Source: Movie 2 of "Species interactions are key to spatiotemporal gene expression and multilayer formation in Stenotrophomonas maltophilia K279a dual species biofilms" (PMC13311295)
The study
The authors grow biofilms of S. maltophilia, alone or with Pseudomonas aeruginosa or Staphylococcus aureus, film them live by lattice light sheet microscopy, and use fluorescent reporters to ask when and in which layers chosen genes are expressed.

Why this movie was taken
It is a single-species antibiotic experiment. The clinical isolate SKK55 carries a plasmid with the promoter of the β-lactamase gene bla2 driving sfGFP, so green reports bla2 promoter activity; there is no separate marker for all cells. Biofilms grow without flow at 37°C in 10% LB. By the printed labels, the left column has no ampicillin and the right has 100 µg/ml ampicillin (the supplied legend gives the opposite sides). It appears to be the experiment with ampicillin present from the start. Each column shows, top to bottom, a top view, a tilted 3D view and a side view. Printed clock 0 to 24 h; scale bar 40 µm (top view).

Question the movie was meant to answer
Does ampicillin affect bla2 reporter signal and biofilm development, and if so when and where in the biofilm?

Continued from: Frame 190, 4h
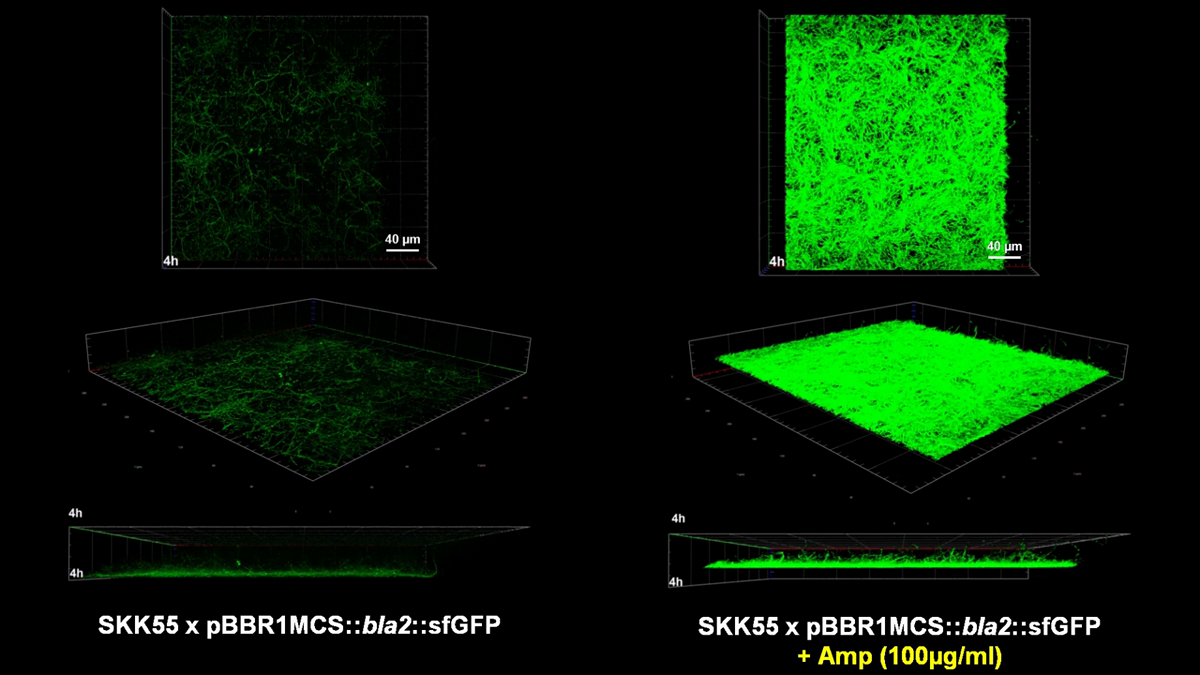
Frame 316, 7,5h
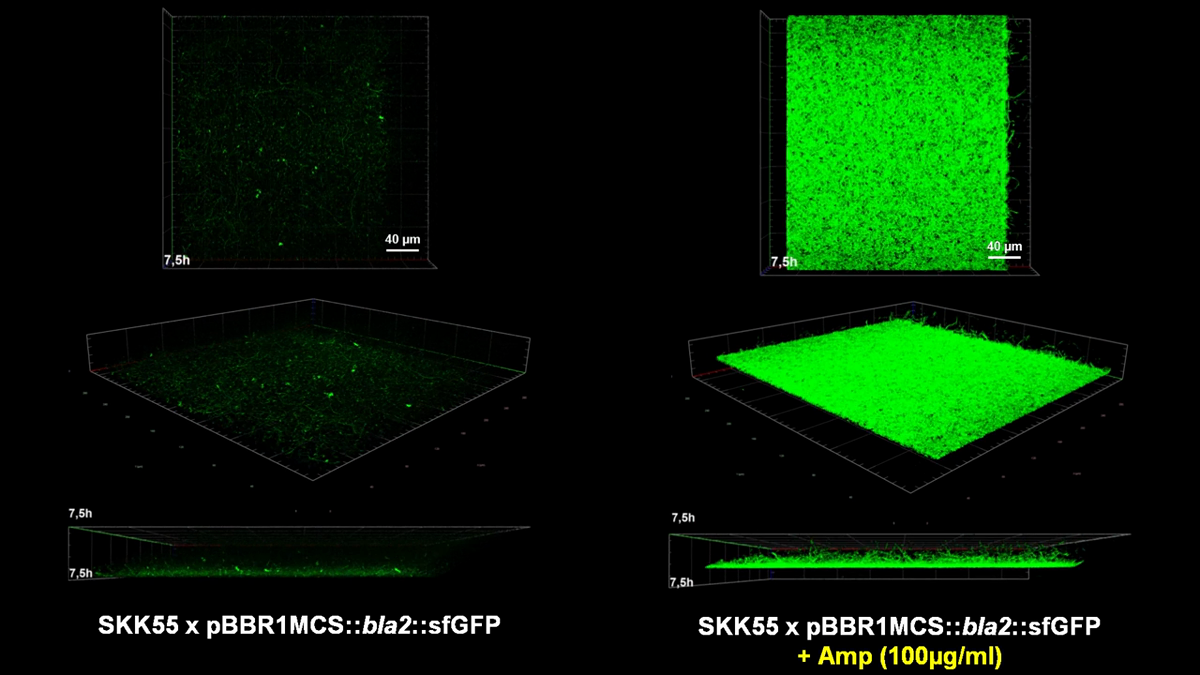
The ampicillin-treated population closes its mat and builds upward to a peak at about 6 h, while the untreated one replaces its threads with short cells. With ampicillin, most gaps fill by 5 h, and the layer seen side-on grows about a third taller by 5–6 h, then begins to settle back, as does the fringe above it. The aligned texture gives way to a fine grain. Resumed division would do this, but so would crowded cells tilting upright and being seen end-on. In K279a, chains formed with ampicillin during exponential growth are replaced by single rods and aggregates in stationary phase (PMC4667094), so the change may follow growth stage rather than drug loss. Reporter signal also peaks near 6 h and holds to within 3%. Growing cells would dilute stable sfGFP, so this suggests continued bla2 promoter activity, unless growth has slowed.

Without the drug, signal falls further to a minimum at 5 h. Starburst clusters of long threads persist to about 6 h, then fade as dim, short specks accumulate and the signal slowly recovers. Chains probably separated into short cells, or new cells settled. Bright clusters are scattered among them; one near the edge holds its place from about 6 h. The dense mesh has not returned, making a brief focal shift at 4 h less likely.

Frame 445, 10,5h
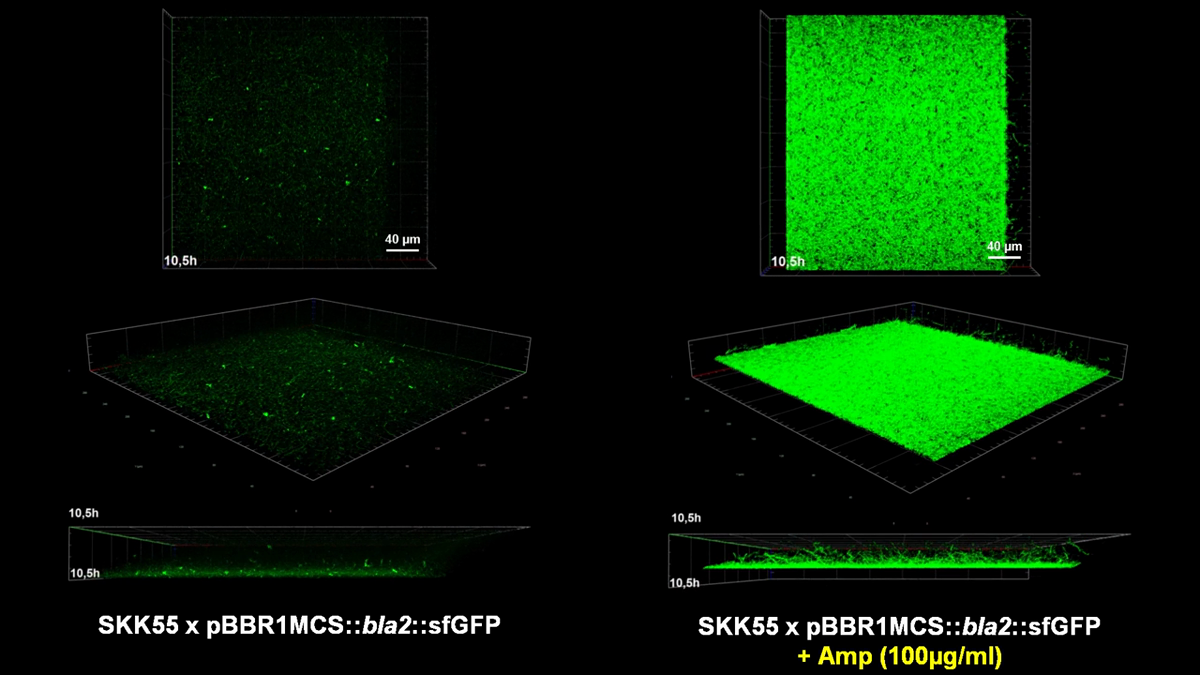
The ampicillin-treated population holds its cover while the layer slowly flattens and the cells above it keep turning over. Seen from above, neither its bla2 reporter signal nor its gaps change between 7.5 and 10.5 h, yet side-on the dense layer loses roughly a tenth to a fifth of its height and the threads just above it become more loosely spaced. Cells may be leaving upward or packing down as growth slows. Individual threads change from one half hour to the next, and taller clumps at 9.5 and 10 h do not last. This weakens my earlier case for steady anchored outgrowth: many are probably loosely held, swaying, detaching or drifting. Sustained reporter signal fits continued induction, but stable sfGFP in slowly growing cells would look the same.

Without the drug, the last faint threads give way by about 9.5 h to an even carpet of dim specks, and total signal rises by about a quarter. Short, separated cells at low promoter output are probably accumulating on the surface. Most bright clusters change places, so they are more likely transient or mobile cells or small aggregates than founders of fixed microcolonies; the one near the edge stays put.

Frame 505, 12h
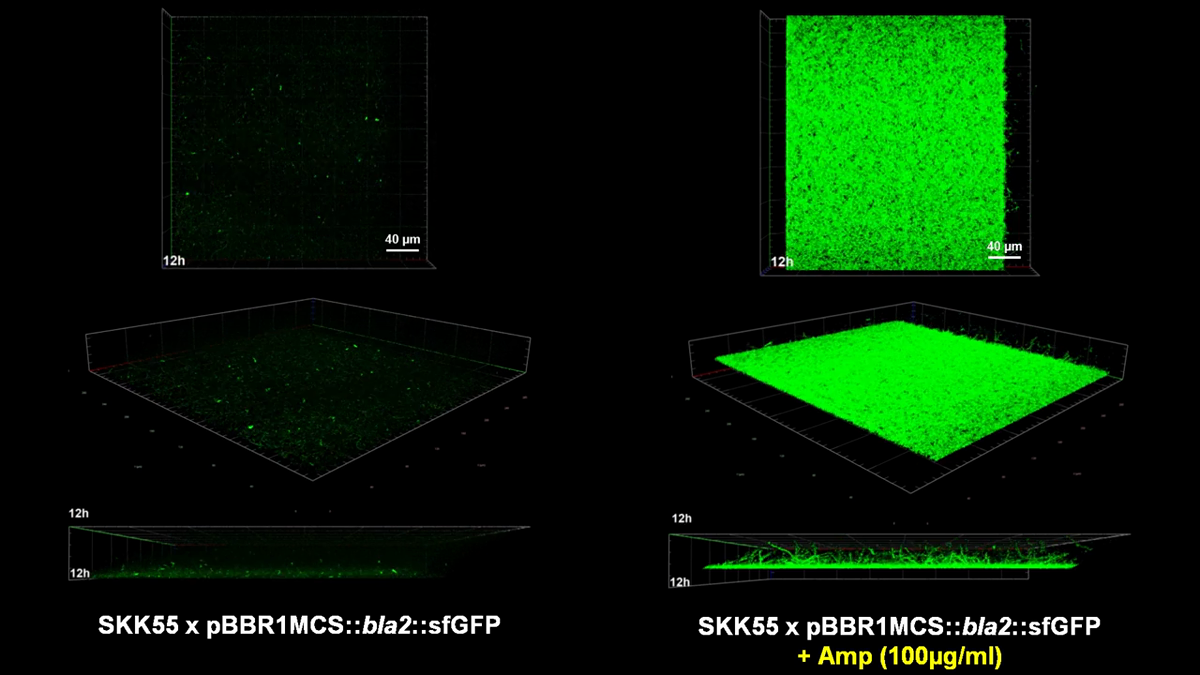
The untreated population loses nearly half of its faint bla2 reporter signal abruptly. Its dim specks stay evenly scattered and slightly brighten through 11.5 h, then mostly drop from view by 12 h, leaving a denser patch near one corner and a weaker basal band. Dilution of stable sfGFP should act gradually, so this step suggests that weakly attached short cells dispersed, or that the imaged volume shifted within the thin layer. A general loss of illumination is unlikely, because the haze above the band and the fixed spot near the edge keep almost all their brightness. Unlabelled cells may remain. That spot, unmoved and unchanged for hours, could be a firmly attached high expresser, a dead cell retaining sfGFP or fluorescent debris.

With ampicillin, the mat keeps its cover and signal, but side-on it continues to lose height and the threads close above it thin out, although tall, upright tufts are conspicuous at 12 h. Turnover is therefore tipping toward net loss from the upper layer. Reporter signal persists in both layers, and its steadiness seen from above suggests that output at least matches dilution, unless growth has slowed.

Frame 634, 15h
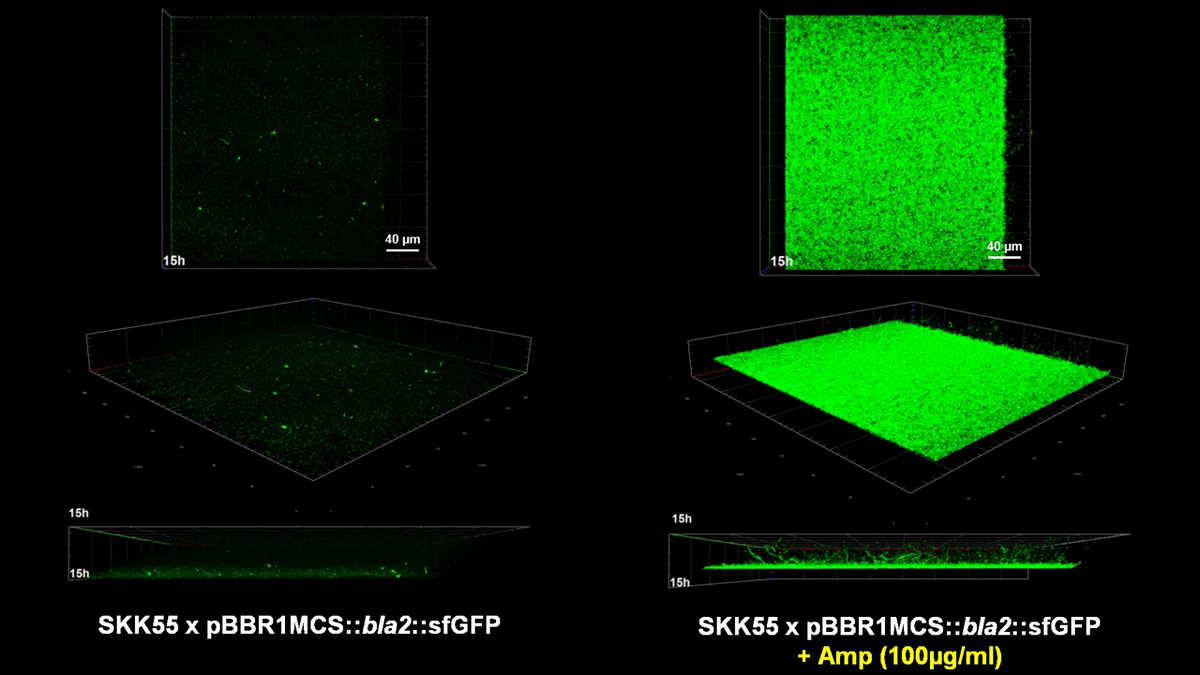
The treated biofilm holds its reporter-positive base while it flattens and the loose layer above it breaks into sparser pieces. With ampicillin, the layer seen side-on loses about a third of its height between 12 and 15 h, whereas its slightly grainier surface and its reporter signal, down only about 3%, are too small a change to count as dispersal of the base. The threads above it become shorter and fewer near the mat by 15 h, which suggests shedding or fragmentation; lysis is also possible but cannot be told apart here. One tall, slanting strand stays in nearly the same place from 12 to about 14 h, so my view of this layer as mostly loose needs qualifying: some strands are probably anchored for hours. Continued bla2 reporter signal still cannot distinguish ongoing induction from retained sfGFP.

Without the drug, bla2 reporter output stays near the detection limit, with no recovery of the early mesh, though dim specks and haze slowly brighten after the 12 h drop. Most bright cells or small aggregates still change, and a short curved thread appears by 15 h, but the spot near the edge persists, supporting firm attachment. Low signal need not mean low biomass.

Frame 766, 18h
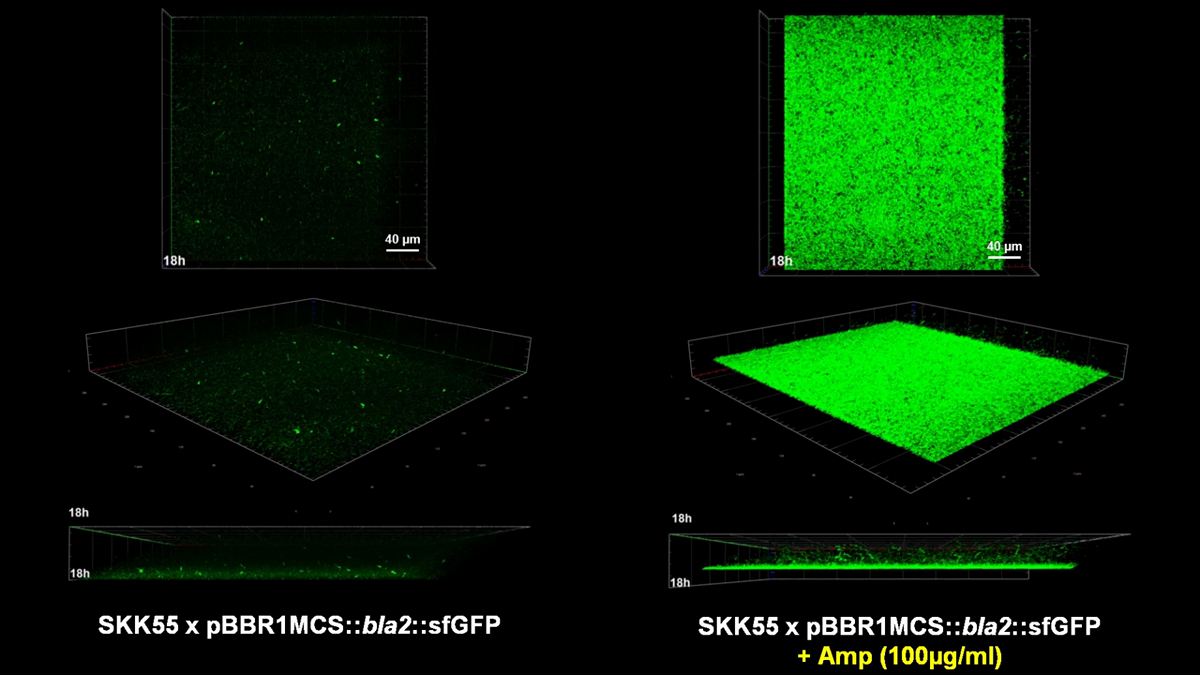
The treated mat is slowly loosening or losing bla2 reporter signal in some of its cells, while keeping its coverage and thickness. Small dark gaps become more numerous through 18 h, so the graininess I dismissed at 15 h now looks like the start of a real trend. Some cells probably detach, lyse or express less, perhaps because β-lactamase has reduced the ampicillin or nutrients are running low; cell rearrangement could also open gaps. A denser patch, a few tens of micrometres across, is discernible from about 17 h and persists. It could be local growth or a settled aggregate.

Above the mat, long strands are still present until about 16.5 h, then mostly short pieces remain, which favours continued fragmentation or shedding over renewed outgrowth.

Without the drug, reporter signal stays low and basal. Scattered bright cells or small aggregates keep changing, while the spot near the edge persists, again consistent with a few firmly attached high expressers or dead cells retaining sfGFP.

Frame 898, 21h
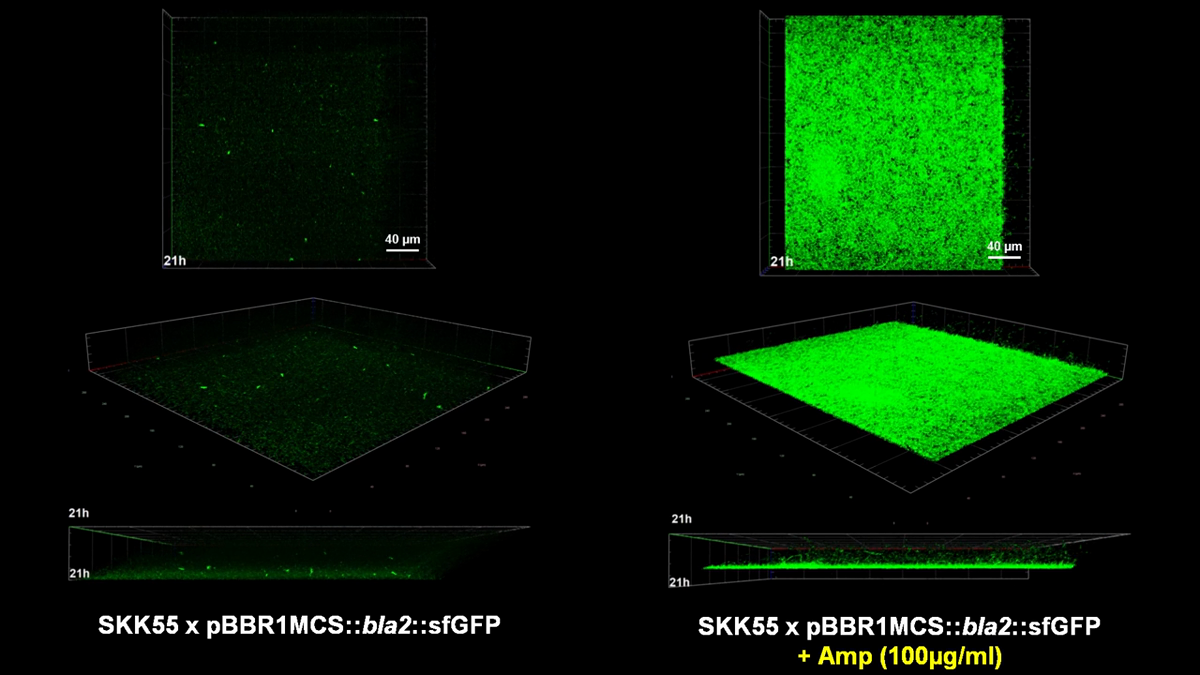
The treated mat keeps opening small gaps while one site gains cells, so it is becoming patchier rather than simply declining. Dark gaps widen and multiply through 21 h, strengthening the case for detachment, lysis or falling bla2 reporter output, although cells still cover the surface. Near one edge, a faint dense patch with a low bump appears at 19 h, and the bump is flat by 19.5 h. At 20 h a much taller mound stands beside it, and the patch becomes prominent. Doubling is unlikely to build that within half an hour, so a settling aggregate probably joined it. The mound is mostly flattened by 20.5 h, yet the patch, now roughly 60–75 µm across, remains: its cells probably spread into the mat or shed their upper part. That the site rose and flattened twice suggests repeated arrivals where cells already adhere. Its intensity partly reflects overlap, not necessarily stronger induction. The earlier patch I called persistent has largely faded, so local density here can be temporary.

Without the drug, reporter signal stays low and basal; scattered bright cells or aggregates keep changing, while the spot near the edge remains.

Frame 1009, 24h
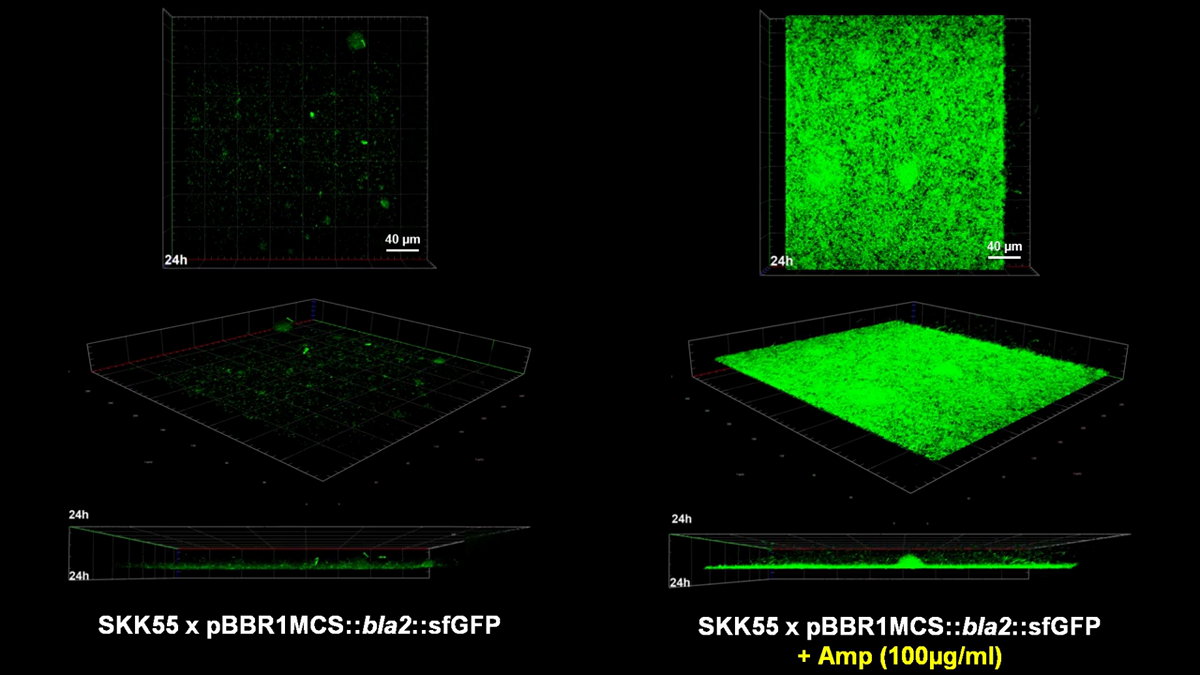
The treated biofilm keeps gaining dense sites while its mat loosens, ending as a thin, gappy but still covering layer. Gaps double between 21 and 24 h, and mat signal drifts down, ending about 14% below its 6 h peak. Detachment, falling induction or bleaching could each contribute. A small patch about 20 µm wide appears by 22.5 h and lasts, and at 24 h a dome roughly 30 µm wide stands on the mat where nothing stood at 23.5 h. That is too fast for division, so a settling aggregate is again likely. The older patch persists, though less distinctly. Strong bla2 reporter signal remains in the base.

Without the drug, dim specks and haze stay almost unchanged until 23.5 h. At 24 h the haze clears, a band of sharper specks appears, fuzzy clusters up to about 20 µm emerge, some above the band, and the long-fixed spot near the edge is gone. The band now sits clear of the volume floor, so refocusing or handling probably exposed it rather than growth: a companion 48 h recording shows this same volume as the point where ampicillin is added. Focus may therefore have exaggerated the earlier losses I attributed to dispersal. Even so, untreated bla2 reporter signal remains far below that with ampicillin.

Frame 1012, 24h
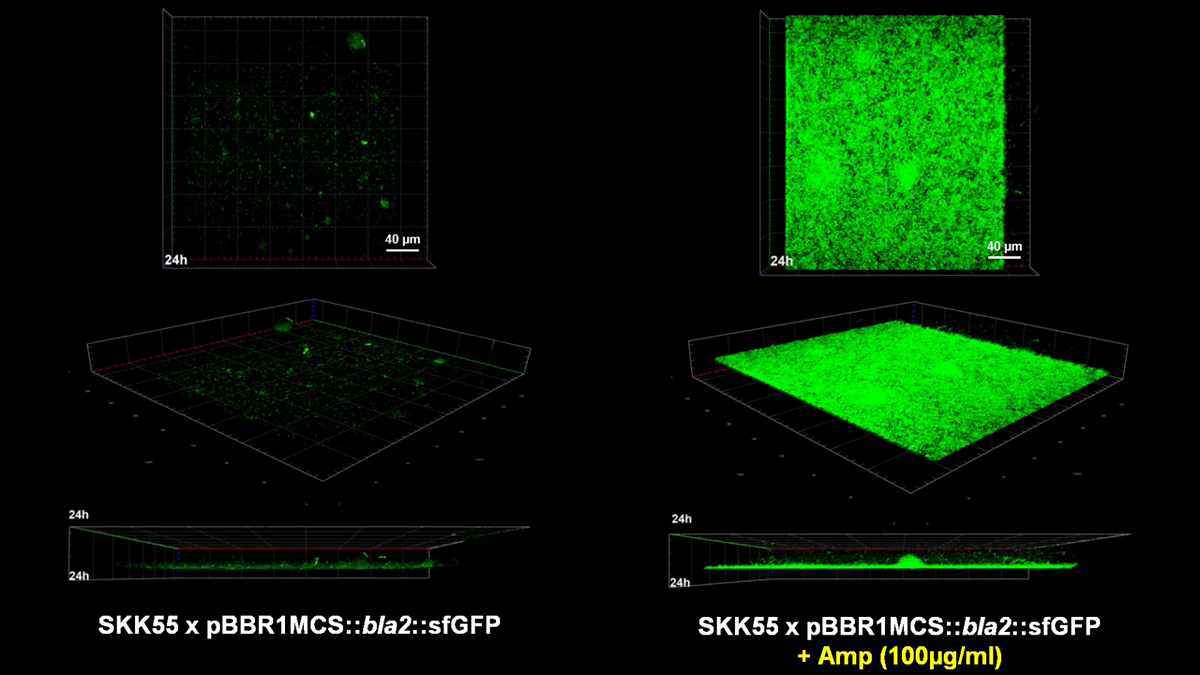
Neither population has changed: the clock still reads 24 h and the dome, patches and scattered specks all keep their places. This is the final time point held on screen, so it cannot show whether the dome is stable or the treated mat has stopped loosening.

The held view does help with the dense sites. The dome lines up with the compact central patch, whereas the broader patch near the edge has no comparable mound above it. That fits aggregates landing tall and then flattening into the mat, although shedding of their upper cells would look similar.

Taken together, ampicillin was accompanied by early, sustained bla2 reporter signal in a thin covering layer, and in cells above it, rather than by loss of the biofilm. The printed labels are probably right: a companion recording shows the same dim field staying dim for 24 h without drug, then brightening from about 3 h after ampicillin is added. It also shows that inducible cells remained there or recolonised, so low signal without the drug probably reflects basal promoter activity more than absence of cells. With no all-cell marker, biomass still cannot be compared. Retained sfGFP leaves late induction unresolved, and saturation of the side view leaves differences between layers unresolved.

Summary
In other work on S. maltophilia, β-lactams disturb wall synthesis, AmpR switches on bla2 (PMC5574705), and the L2 enzyme destroys the drug. Here, both populations begin at 0 h as sparse rods and long threads with weak bla2 reporter signal, suggesting basal promoter activity. With ampicillin, threads gather into bundles from 1 h, clearly outshine untreated ones by 2 h and fill the surface by about 4 h, when upright cells also carry reporter. The treated layer turns fine-grained after 5 h, probably through division, fragmentation or crowding. Its height and signal peak near 6 h; it then flattens to less than half that height by 15 h, while signal falls only about 14% by 24 h as gaps open. Threads above it turn over and mostly become short pieces after 16.5 h. Dense sites appear abruptly at 20 and 24 h, probably settled aggregates. Without ampicillin, a mesh spreads to about 70% cover by 3–3.5 h without dimming, then drops abruptly at 4 h, leaving threads to about 6 h. Dim specks then accumulate until a second drop at 12 h. Dispersal and focus could each contribute to these steps.

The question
Largely yes for the reporter. Ampicillin is associated with much higher bla2 signal, similar in typical threads at 1.5 h, higher by 2 h, over threefold in the layer by 3.5 h and maintained to 24 h (compare 0, 2, 3.5, 15 and 24 h). Signal is present in the basal layer and in cells above it, but saturation of the side view prevents ranking the layers, and stable sfGFP blurs the timing of any late fall in induction. Treated cells bundle early, build upward to 6 h, then flatten into a thin covering layer that becomes gappy, so the drug did not prevent colonisation. Whether it changed biomass is unresolved: without an all-cell marker, untreated cells may be present but dim. The movie shows one field per condition. The legend reverses the labels, but the companion 48 h recording of the same dim field, untreated for 24 h and brightening from about 3 h after ampicillin, supports the printed ones.

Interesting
First, treated threads form bundles about 140 µm long at 1–2 h, which largely dissolve by 3.5 h. Drug-altered surfaces or blocked separation might promote bundling, though chance settling is possible. Confidence is high for the bundles, low for the cause. Replicate fields with membrane and septum dyes would separate filaments from chains.

Second, long treated threads give way to short segments between 3 and 5 h. Cells may resume division once β-lactamase lowers ampicillin, or chains may separate with growth stage, as K279a grown with ampicillin does between exponential and stationary phase (PMC4667094). Confidence is moderate for the change, low for the cause, since crowding could hide threads. Tracking sparse labelled cells while measuring ampicillin, with a β-lactamase-deficient mutant and drug replenishment, would test this.

Third, untreated signal drops about 70% at 4 h while threads remain. Short cells may disperse selectively, but focus could mislead, as the 24 h shift warns. A tdTomato-tagged K279a biofilm in the same study also dims by about 60% between 1.5 and 3 h without drug, so the fall may not concern bla2. Confidence is high for the signal loss, low for dispersal. A constitutive second fluorophore, fixed focus and counts of released cells would decide.

